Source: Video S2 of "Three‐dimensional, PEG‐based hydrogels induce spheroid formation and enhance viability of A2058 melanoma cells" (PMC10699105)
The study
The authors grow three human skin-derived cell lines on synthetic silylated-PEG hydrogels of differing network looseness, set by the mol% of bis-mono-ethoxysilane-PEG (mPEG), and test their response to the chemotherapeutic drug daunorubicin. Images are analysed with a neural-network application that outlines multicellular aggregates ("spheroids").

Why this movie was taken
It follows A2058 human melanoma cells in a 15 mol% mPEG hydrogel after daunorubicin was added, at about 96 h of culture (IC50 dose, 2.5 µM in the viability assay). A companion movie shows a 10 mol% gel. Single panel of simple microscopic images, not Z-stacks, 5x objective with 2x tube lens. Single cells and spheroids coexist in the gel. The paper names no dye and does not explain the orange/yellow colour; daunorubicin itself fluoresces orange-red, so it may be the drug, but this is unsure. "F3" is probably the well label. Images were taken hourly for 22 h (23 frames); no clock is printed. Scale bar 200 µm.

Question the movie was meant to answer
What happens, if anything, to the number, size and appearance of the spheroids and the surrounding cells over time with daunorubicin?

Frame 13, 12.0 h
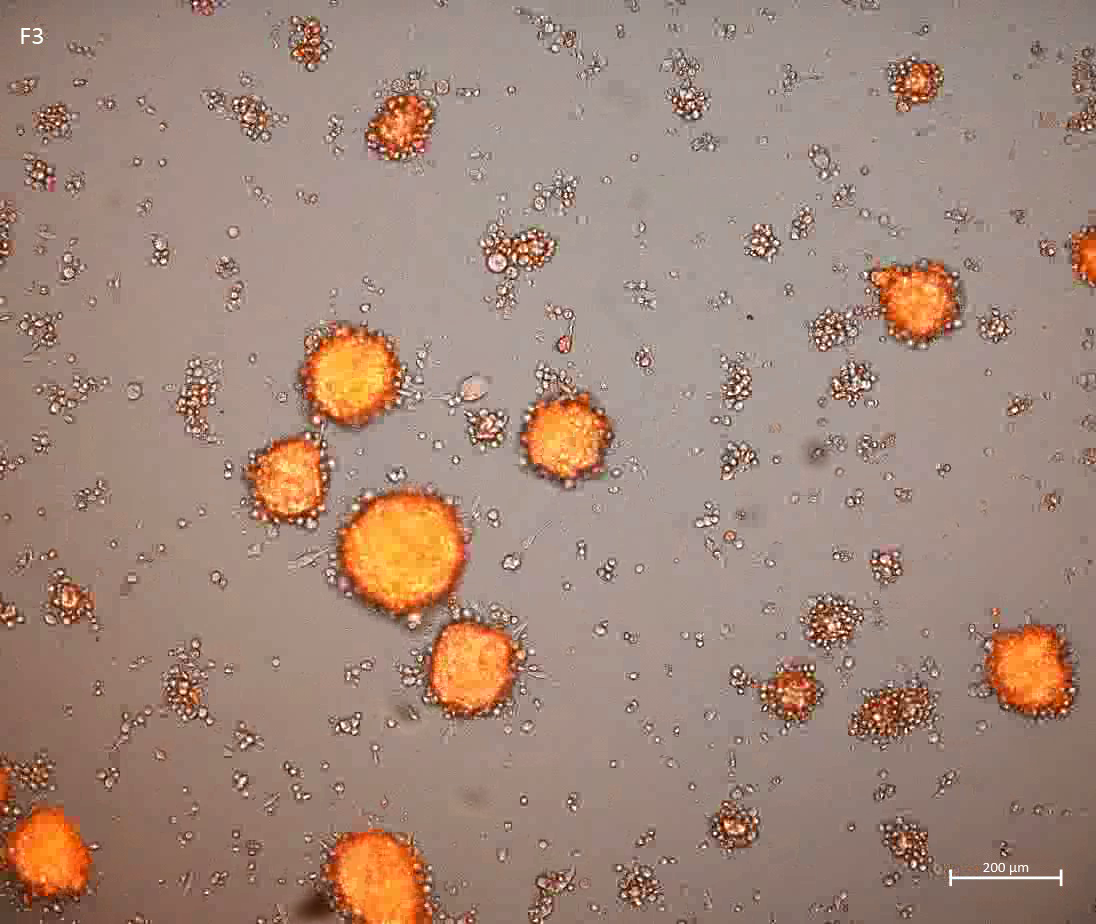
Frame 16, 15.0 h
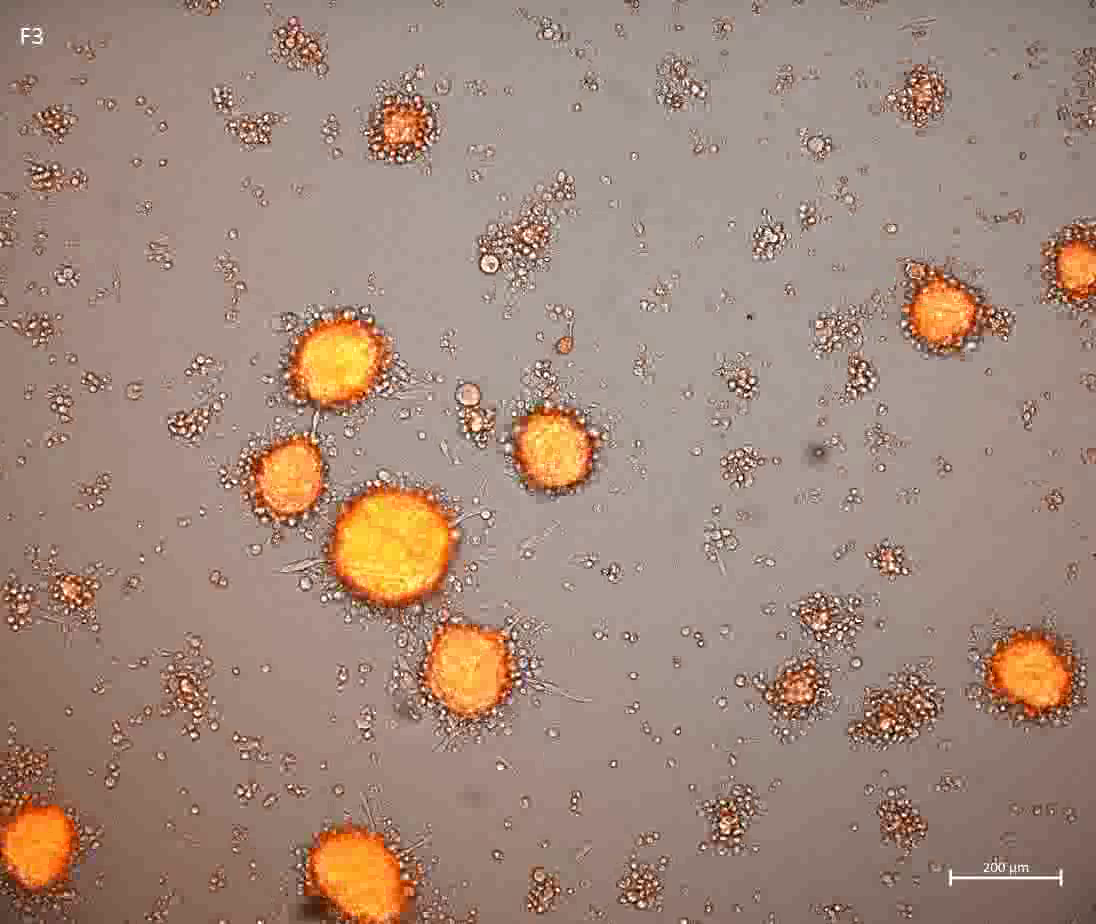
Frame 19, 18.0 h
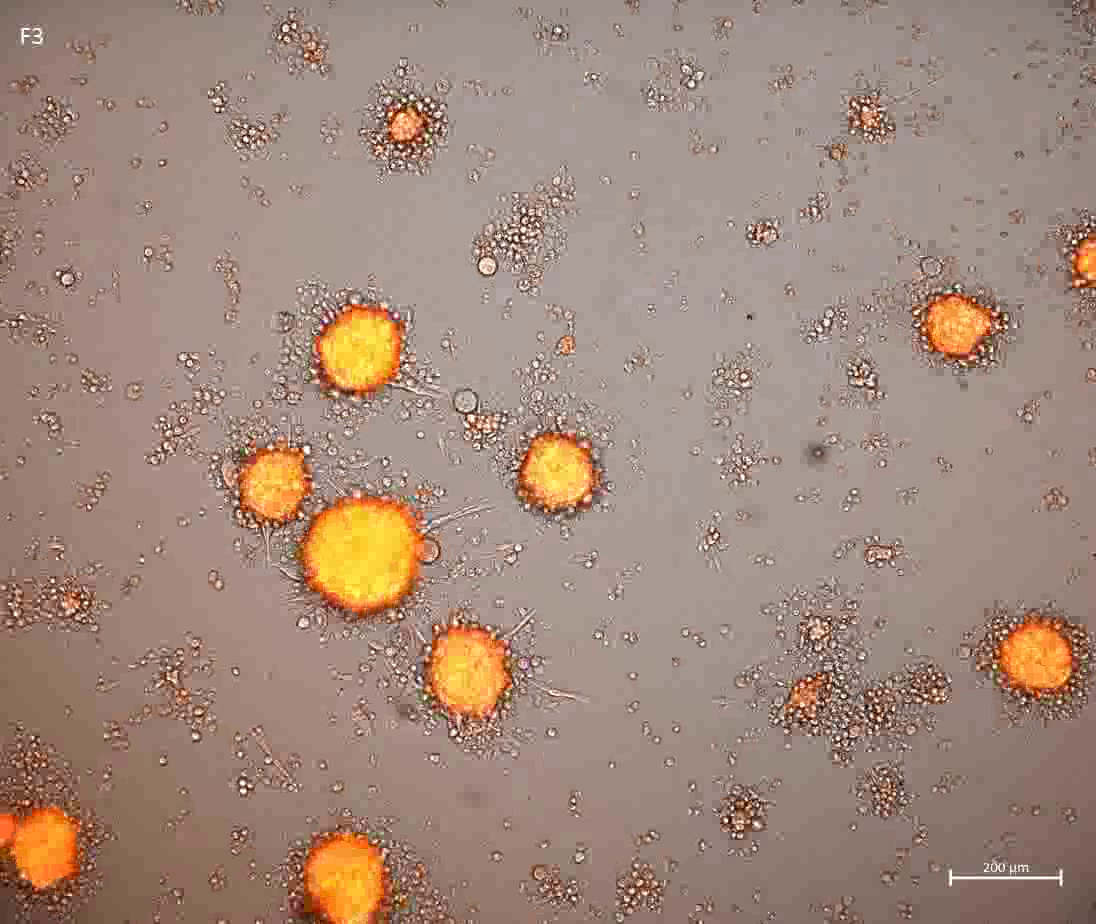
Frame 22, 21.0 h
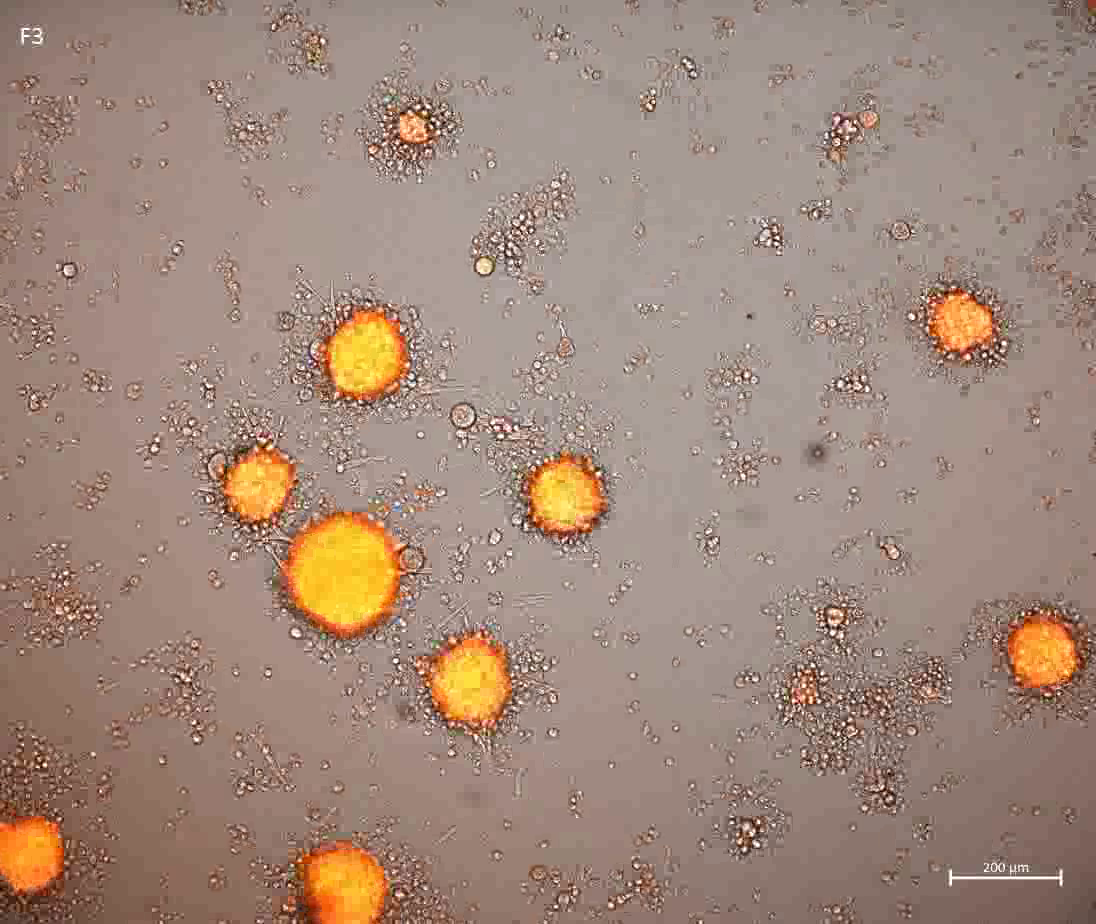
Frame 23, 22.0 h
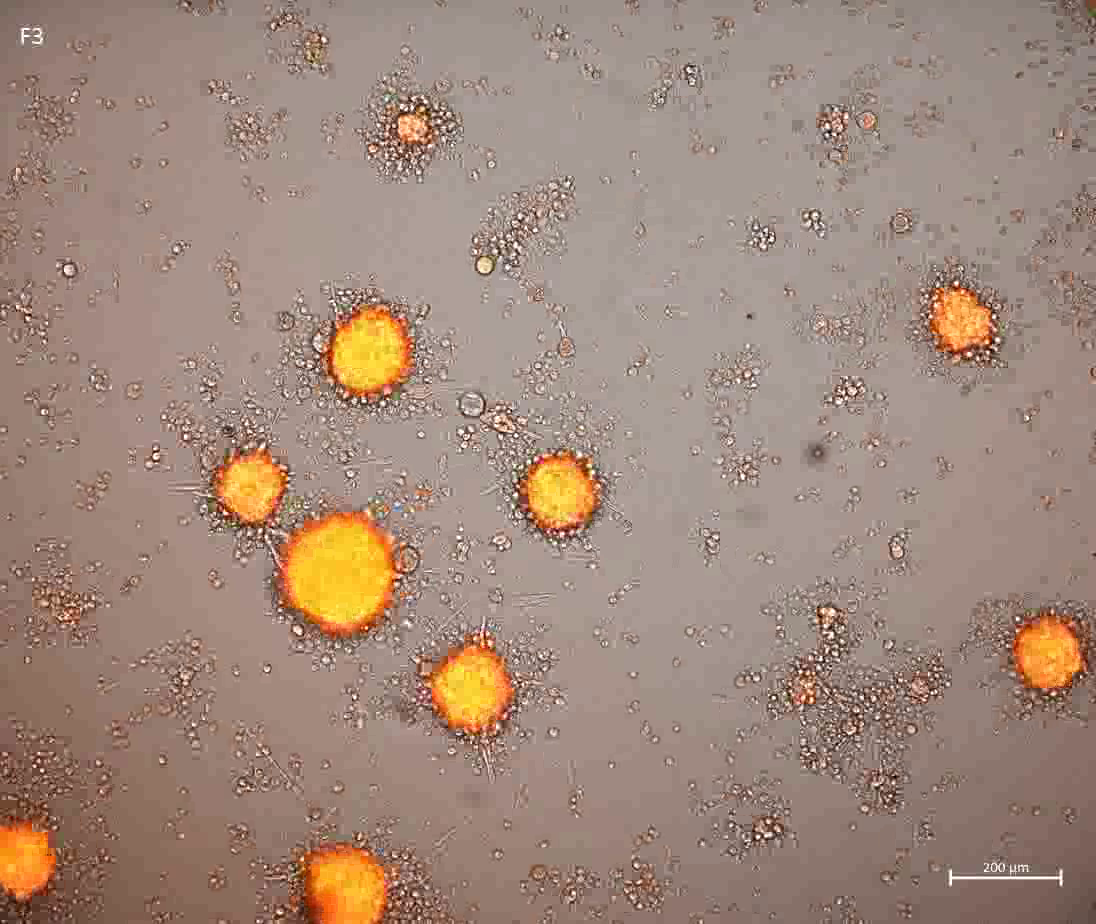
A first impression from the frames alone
Core loss is too size-dependent for simple surface erosion. Frames show the small upper core falling from about 100 to 50 µm wide from 12 to 22 h. The right-hand and upper right-hand cores lose about 15%, and the largest (about 220 µm) stays nearly constant. If each surface lost the same thickness, the roughly 25 µm of radius lost by the small one would shrink the largest by about 50 µm, and no such change is seen. Inference: surface-to-volume ratio alone does not explain the pattern. Large spheroids may have stronger cohesion or more matrix, receive less drug per cell, or replace rim cells. Near-saturated glow could also hide rim loss on the largest.

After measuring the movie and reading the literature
Small drugged tumour balls shrink more than big
In one filmed gel with daunorubicin, all eight smaller melanoma clusters lost a thicker outer layer over about ten hours than the largest one did, so the loss is not an equal-thickness peel; why is untested, and no drug-free film exists.

What cannot be settled comes first. There is no drug-free movie, the supplement's treated-versus-untreated graphs would not open, and nothing is stained for death or adhesion. Whether the drug causes the pattern, and how, is untested.

What is seen: melanoma spheroids take on an orange glow and shed rounded cells into a halo while the core shrinks. I measured core radius from about 12 to 21 h by three outlines. In the main movie all 8 smaller spheroids lost more radius than the largest, by every outline. The small upper one lost 15, 21 or 7 µm; the two right-hand ones 10-12 µm by glow and 3 µm by ring; the largest about 2 µm or none. Spearman correlations are -0.77 to -0.83 (n=9). The first reader's halving is partly dimming: by half-maximum the core goes from about 100 to 66 µm across.

Red is clipped in the cores, so hidden rim loss was the main worry. Green and blue leave the largest rim in place, and imposed shrinkage was recovered, with a few micrometres hidden by added glow.

Results against this reading: 6-8 of 36 pairs run the other way; spheroids of similar size lose 3 to 11 µm; above 55 µm radius the ring trend is not significant (p 0.051). In the 10 mol% gel, 4-5 of 5 smaller spheroids lost more than the largest, but the half-maximum trend is absent (-0.09; -0.40 without one unstable object).

So equal-thickness loss is rejected for the main movie and probably for the other. The reader's candidate causes are open. Diffusion-limited supply would itself give loss near 1/r, so surface erosion in that form survives. Early compactness did not predict loss, though the proxy is crude.

The paper plots only number and mean area and reads rising mean area as surviving spheroids growing. In this field 9 of 9 tracked complete spheroids shrank, losing 17-18% of mean area. I had thought loss of small ones explains the rise, but the all-object mean rises at two thresholds and is flat at a third, so that is a possibility only. Three replicates cannot be judged from one field.

The nearest paper opened, PMC6976639, already shows outside-in death and tougher large cores; PMC8188192 shows less doxorubicin entry with size. What is left as new is the spheroid-by-spheroid test of equal-shell loss in a mixed-size gel: a new case of a known kind. Unsaturated stacks over many sizes, with and without drug, would decide.

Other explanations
1. Clipped glow hides rim loss on the largest. For: red is at 255 in cores; in a model, doubling the glow hides 11 of 12 µm. Against: unclipped green and blue rim stays near 105 µm; shrink control with extra glow recovers 13 of 15 µm. A few µm could be hidden. 0.1 as full explanation.
2. Dimming and debris exaggerate small-core loss. True for the fixed outline (adds 2-5 µm); half-max is nearly immune and the order stays. 0.1 as full explanation.
3. Loose small aggregates fall apart. Early solidity did not predict loss (rho -0.36, p 0.19, n=15); weak proxy, single-plane. 0.35.
4. Glow (drug load). Glow correlates with size (0.78) and loss (-0.69), but adds nothing once size is controlled (partial 0.11; size given glow -0.84).
5. Rim replacement by division in the largest: no evidence seen, not tested; 0.05.
6. Not drug-caused (untreated spheroids do the same): not testable in the movies; Fig. 6A is one still control.

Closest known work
PMC6976639 (opened, passages), nearest: A431 spheroids of many sizes, auristatin or ADC, live imaging; death runs periphery inward, ADC payload is more concentrated in small spheroids, larger cores more resilient. Same: size-graded, outside-in loss. Differs: other drug, days, spheroids cultured by size; GR50 trends opposite.
PMC8188192 (opened, passages): doxorubicin diffusion falls with A549 spheroid size; larger need 2.3-6.9-fold more drug than about 200 µm ones. Differs: endpoint viability; at high doxorubicin toxicity was size-independent.
PMC2074578 (opened, passages): daunorubicin shrinks glioma spheroids dose-dependently; the passages read have no size comparison.
PMC13297100 (not opened; abstract only).
Left as new: radius loss against starting radius, spheroid by spheroid, in a mixed-size gel under daunorubicin, against an equal-shell model.

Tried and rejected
Fixed threshold alone: inflated by dimming. Ring alone: reads low on the small core. Half-max in S1: no significant trend, even without the jumping object. Solidity: no significant effect. Glow: no effect once size is controlled. 'Lost area is the same for all sizes': area loss vs radius not significant (rho -0.32 to -0.48, p 0.07-0.24), but it ranges 1,084-7,717 µm² by glow outlines, so not claimed. 'Mean area rises because small ones vanish': depends on threshold and start frame in the main movie; in S1 my all-object mean rose 8-20% while the paper's 10% gel fell, so narrowed to '9 of 9 tracked ones shrank'. Edge spheroid 10 left out of fits. Untreated data unavailable.

